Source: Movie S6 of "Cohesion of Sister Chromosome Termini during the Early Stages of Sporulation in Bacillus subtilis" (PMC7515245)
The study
The authors use time-lapse imaging of live Bacillus subtilis, held in a microfluidic chamber at 32°C, to follow the terminus region of the chromosome during sporulation in wild-type and mutant cells.

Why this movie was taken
It shows strain CRW595 (tetOR-mCh WALP23-gfp spoIIGA), a sporulation mutant lacking activity of σE, the sigma factor needed for mother cell-specific gene expression; it is to be compared with wild type. Red is TetR-mCherry bound to a tetO array at 171°, marking the chromosome terminus; green is WALP23-GFP, marking the membrane, including cell outlines and division septa. Single panel, red and green overlaid; the caption refers to one representative cell, but neighbouring cells are also in view. The caption gives 3 to 8 h after resuspension in sporulation medium, the matching kymogram 3 to 6.5 h. The frame interval is uncertain: usually 3 min, but the figure legend says 30 min; 70 frames at 3 min would be about 3.5 h. Scale bar stated as 1 µm, not evident in the frames shown.

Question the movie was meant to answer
In cells lacking σE activity, where are the terminus foci over time, and how do their number and position relate to any septa that form?

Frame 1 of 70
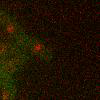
A starved *Bacillus subtilis* cell normally stretches two chromosomes from pole to pole, with origins at the ends and termini near the middle, then divides close to one pole. The septum traps about a third of one chromosome in the small forespore, and the DNA pump SpoIIIE brings in the rest, terminus last. Forespore σF then signals across the septum to SpoIIGA, which activates σE in the mother cell. From other work, σE-dependent proteins start engulfment and block a second septum at the opposite pole. Without SpoIIGA, σE stays inactive and cells commonly become disporic, with both chromosomes pumped into forespores at the two poles. The movie asks whether TetR-mCherry, bound near the terminus, follows that route.

At the start, the cell at the edge of the cluster holds one compact terminus focus, and a few neighbours also show foci. One focus could be an unfinished or single terminus, or two sister termini too close to resolve; a fainter spot beside it is too near noise to count. WALP23-GFP gives only a diffuse membrane haze, with no septum resolved, so the cell is probably undivided, though a thin septum could be missed and its poles cannot be placed confidently.

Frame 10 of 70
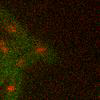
The terminus of the edge cell stays near mid-cell as a single cluster, with no lasting separation of sister termini and no polar move. Its TetR-mCherry focus persists throughout and shifts only slightly outward, together with the cell's outer end, so much of that is probably the cell elongating or being nudged along rather than DNA transport. For one frame (frame 6, 15 min) the focus appears as two spots well under one cell width apart, then closes again; it ends elongated. That could be two sister termini briefly resolved, but a single frame in so noisy a movie does not establish it. The faint spot beside it at the start did not last, supporting its dismissal as noise.

WALP23-GFP shows no cross-band in this cell, so it is probably still undivided, though a forming septum could be missed.

A neighbour's terminus resolves from haze into a clear focus, then looks dimmer and more diffuse. The locus probably moved in and out of focus; a new replication event cannot be inferred. At 3 min per frame, this stretch covers about 27 min.

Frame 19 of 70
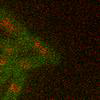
The edge cell's terminus region now probably contains two sister loci lying close together near the limit of resolution, as expected if replication has finished and both termini remain near mid-cell. Its TetR-mCherry signal looks double early in the interval, returns to one compact focus, then appears as two touching spots in the current frame. Because the doublet comes and goes and its axis changes, it fits short-range, confined motion of two loci better than steady separation; noise and compression could still break up a single focus. This strengthens the earlier hint of sister termini, without dating when they were copied.

Neighbouring cells behave similarly. Just behind the edge cell, a neighbour's terminus shows for about three frames as two foci up to roughly one cell width apart, then closes to a single focus, so a wide split need not last. The terminus near the cluster's upper edge also briefly shows as two foci, merges, then looks elongated.

No terminus has made a sustained move toward a pole. WALP23-GFP shows the cell bodies but no cross-band, so SpoIIIE pumping cannot be inferred; a septum still too thin to see remains possible.

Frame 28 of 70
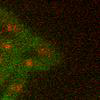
The edge cell now begins to divide close to one pole. In the last few frames WALP23-GFP gathers into a faint band across its inner end, the one facing the cluster, and the band stays in place, so it is probably the first polar septum rather than a passing bright patch. In sporulation that septum would cut off a small forespore holding part of one chromosome.

The terminus has not yet responded. Its TetR-mCherry doublet closes into a focus that alternates between compact and diffuse and keeps its position near mid-cell, almost one cell width from the new band. Two unresolved sister termini remain possible, but so does one locus drifting through focus. The final dimming is no larger than earlier flicker, so it does not indicate lost DNA. A delay is expected, since SpoIIIE brings the terminus in last, after the rest of the trapped chromosome.

The neighbouring termini also hold their places, and the striped signal at the upper edge is compression, not three loci.

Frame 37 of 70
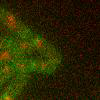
The edge cell's terminus is now drawn to its new polar septum, as expected when SpoIIIE pumps in the last part of the trapped chromosome. The WALP23-GFP band at the cell's inner end strengthens first; then the TetR-mCherry focus leaves mid-cell, covers most of a cell width within about five frames (roughly 15 min) and comes to rest against the band. The outer end of the cell keeps its place, so this is movement within the cell, not the cell being carried. Which side of the septum the terminus occupies is not resolved, and the pump itself is not labelled.

The neighbour just behind does something different. A membrane band appears where its single terminus lies, near the middle of the cell, and the focus then stretches and gives way to two dimmer foci, one on each side, about one and a half cell widths apart. That is what medial division between two sister chromosomes would produce, rather than two polar forespores.

At the cluster's lower edge, another terminus moves until it overlaps a bright membrane patch; cell crowding leaves its meaning open.

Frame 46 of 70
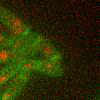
The edge cell now builds a second septum at its opposite pole, the disporic behaviour expected when σE cannot block it. A WALP23-GFP band appears just inside the outer end about 30 min after the first one, and both bands persist, leaving a central mother cell compartment about two cell widths long. The terminus stays beside the first septum until after the second has formed. It then leaves and travels toward the second, covering about half the distance by the current frame while both septa hold their places. Cell displacement cannot explain that; SpoIIIE pumping of the second chromosome probably does. No TetR-mCherry focus remains at the first septum, so either a sister terminus has already entered that forespore and cannot be seen there, or the same unresolved locus has moved on.

The upper-edge cell also forms a septum, at the end facing the edge cell. Its terminus, briefly double, begins to move toward it.

The separated foci of the neighbour behind hold a nearly constant spacing with the membrane band between them, as two daughters of a medial division would.

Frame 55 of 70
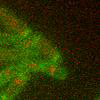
The edge cell's terminus completes its journey to the second polar septum, and its focus is then lost there. TetR-mCherry reaches the WALP23-GFP band at the outer pole around frame 50, touches it for a few frames, then fades to little above background. What remains is an even TetR-mCherry glow filling the compartment between the two septa. Bleaching or a change of focus does not explain this well: the protein is still there, but unbound, while the separated foci of the neighbour behind stay bright. The simplest reading is that the last tetO array has left the mother cell, stripped of TetR as SpoIIIE pulls it through. The forespores carry little TetR-mCherry, which would hide an array that had arrived.

The upper-edge terminus follows the same course. It moves along its cell to the septum facing the edge cell, settles against it for several frames, and dims sharply by the current frame as diffuse signal fills that compartment too.

The separated pair keeps nearly the same spacing, with the membrane band between them, fitting medial division.

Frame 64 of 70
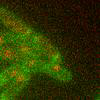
The edge and upper-edge cells now look like mother cells that have lost their termini. Over about 27 min TetR-mCherry stays spread through each compartment, stopping at its visible WALP23-GFP septa, and no compact focus returns. The short compartments beyond these septa have strong membrane signal but little TetR-mCherry, as forespores with little TetR would. A weak signal at the edge cell's outer septum cannot be told from membrane bleed-through, so delivery into the forespore is inferred, not seen.

The neighbour behind is not on that route. Its leading terminus lies well back from the rounded cell end, with no septum between them, and keeps roughly the same setback as the end shifts outward, so the whole cell is probably growing or being displaced. Its partner flickers between compact and diffuse; their separation ends slightly wider. The membrane band between them weakens, perhaps as the two daughters tilt or separate at a completed division.

Two lower-edge termini end closer together, and another terminus shifts inward from the field's border, both probably through cell rearrangement.

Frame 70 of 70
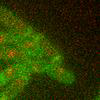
The edge cell ends the movie as a disporic sporangium with no clear terminus focus in its mother cell. Both polar WALP23-GFP septa remain, and TetR-mCherry is still diffuse between them. A faint spot in the final frame is no stronger than the texture of that glow, so it is not a returned terminus. The upper-edge cell likewise keeps its septum and diffuse signal. Both fit σE-negative cells that have pumped their last terminus into a forespore, although the arrays are not visible inside.

The neighbour behind still has two termini. The leading focus, its partner and the cell end drift outward together over about 18 min, and the foci now stay slightly farther apart than before, as expected of daughters of a medial division that are elongating. The band between them does not recover. No septum cuts off the rounded end ahead of the leading terminus, so it is an ordinary cell pole, not a forespore. The lower-edge termini part again, in a fluctuating way.

Wild type normally keeps one terminus in the mother cell; its absence in the two dividing edge cells is the clearest mutant behaviour here.

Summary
In starved *B. subtilis*, polar division traps part of one chromosome in the forespore, and SpoIIIE pumps in the rest, terminus last. From other work, cells without σE activity do not block the second division site, often become disporic, and still translocate DNA [PMC4423119].

Assuming 3 min per frame, the movie lasts about 3.5 h. For the first 80 min or so, termini stay near mid-cell; the edge cell's TetR-mCherry focus is sometimes double, as at frame 19 (54 min), but the doubling does not last. A WALP23-GFP septum appears at its inner pole around frame 28 (81 min), and by frame 37 (108 min) the terminus rests against it. A second septum forms at the outer pole around frame 39 (about 115 min). The terminus leaves the first septum around frame 44, reaches the second by about frame 50 (147 min) and loses its focus there by frame 55 (162 min), leaving diffuse TetR-mCherry between the septa until the end. The upper-edge cell's terminus likewise moves to a septum and vanishes. A neighbour instead divides near its middle, with one terminus on each side (frames 30 to 37).

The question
The movie largely answers this. In the edge cell, one terminus focus, at times double, sits near mid-cell; two polar septa form about 30 min apart; the focus goes to the first, then to the second, and disappears. Each approach follows the septum's appearance, and the septa hold still meanwhile, so cell displacement does not explain it. This fits both chromosomes being pumped out of the mother cell.

In what is most likely the wild-type movie (S1, by file order), one septum forms, the terminus moves to it, and a focus then reappears and stays in the mother cell. In what is most likely the *spoIIIE36* movie (S3), septa form but termini stay away from them, supporting SpoIIIE as the cause.

Two limits remain. The termini are not seen inside the forespores, which contain little TetR-mCherry, so delivery is inferred. Two sister termini in the edge cell are likely but not continuously resolved.

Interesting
1. TetR-mCherry turns diffuse in the mother cell once the focus is lost (frames 55 to 70). SpoIIIE strips proteins from the DNA it moves [PMC3646729], so freed TetR probably has no array left to bind. Loss of binding for another reason is possible. Confidence is moderate to high. Making TetR in the forespore would show whether the array arrives.

2. The terminus visits the two septa in turn, staying at the first for roughly 25 min, until after the second has formed (frames 36 to 50). Paired sister termini may be pulled together by the first pump, the remaining one then being released to the second; its focus is dimmer afterward, but noisily so. Confidence is moderate. Faster z-stacks and distinguishable tags on the two copies would test it.

3. WALP23-GFP brightens about threefold in the edge cell (frames 1 to 70). Part of this is a sudden step between frames 30 and 31 that also lifts the background, so it is instrumental or display-related; the gradual remainder could be continued reporter synthesis. Confidence in its cause is low. Raw intensities and blocking translation would separate these.

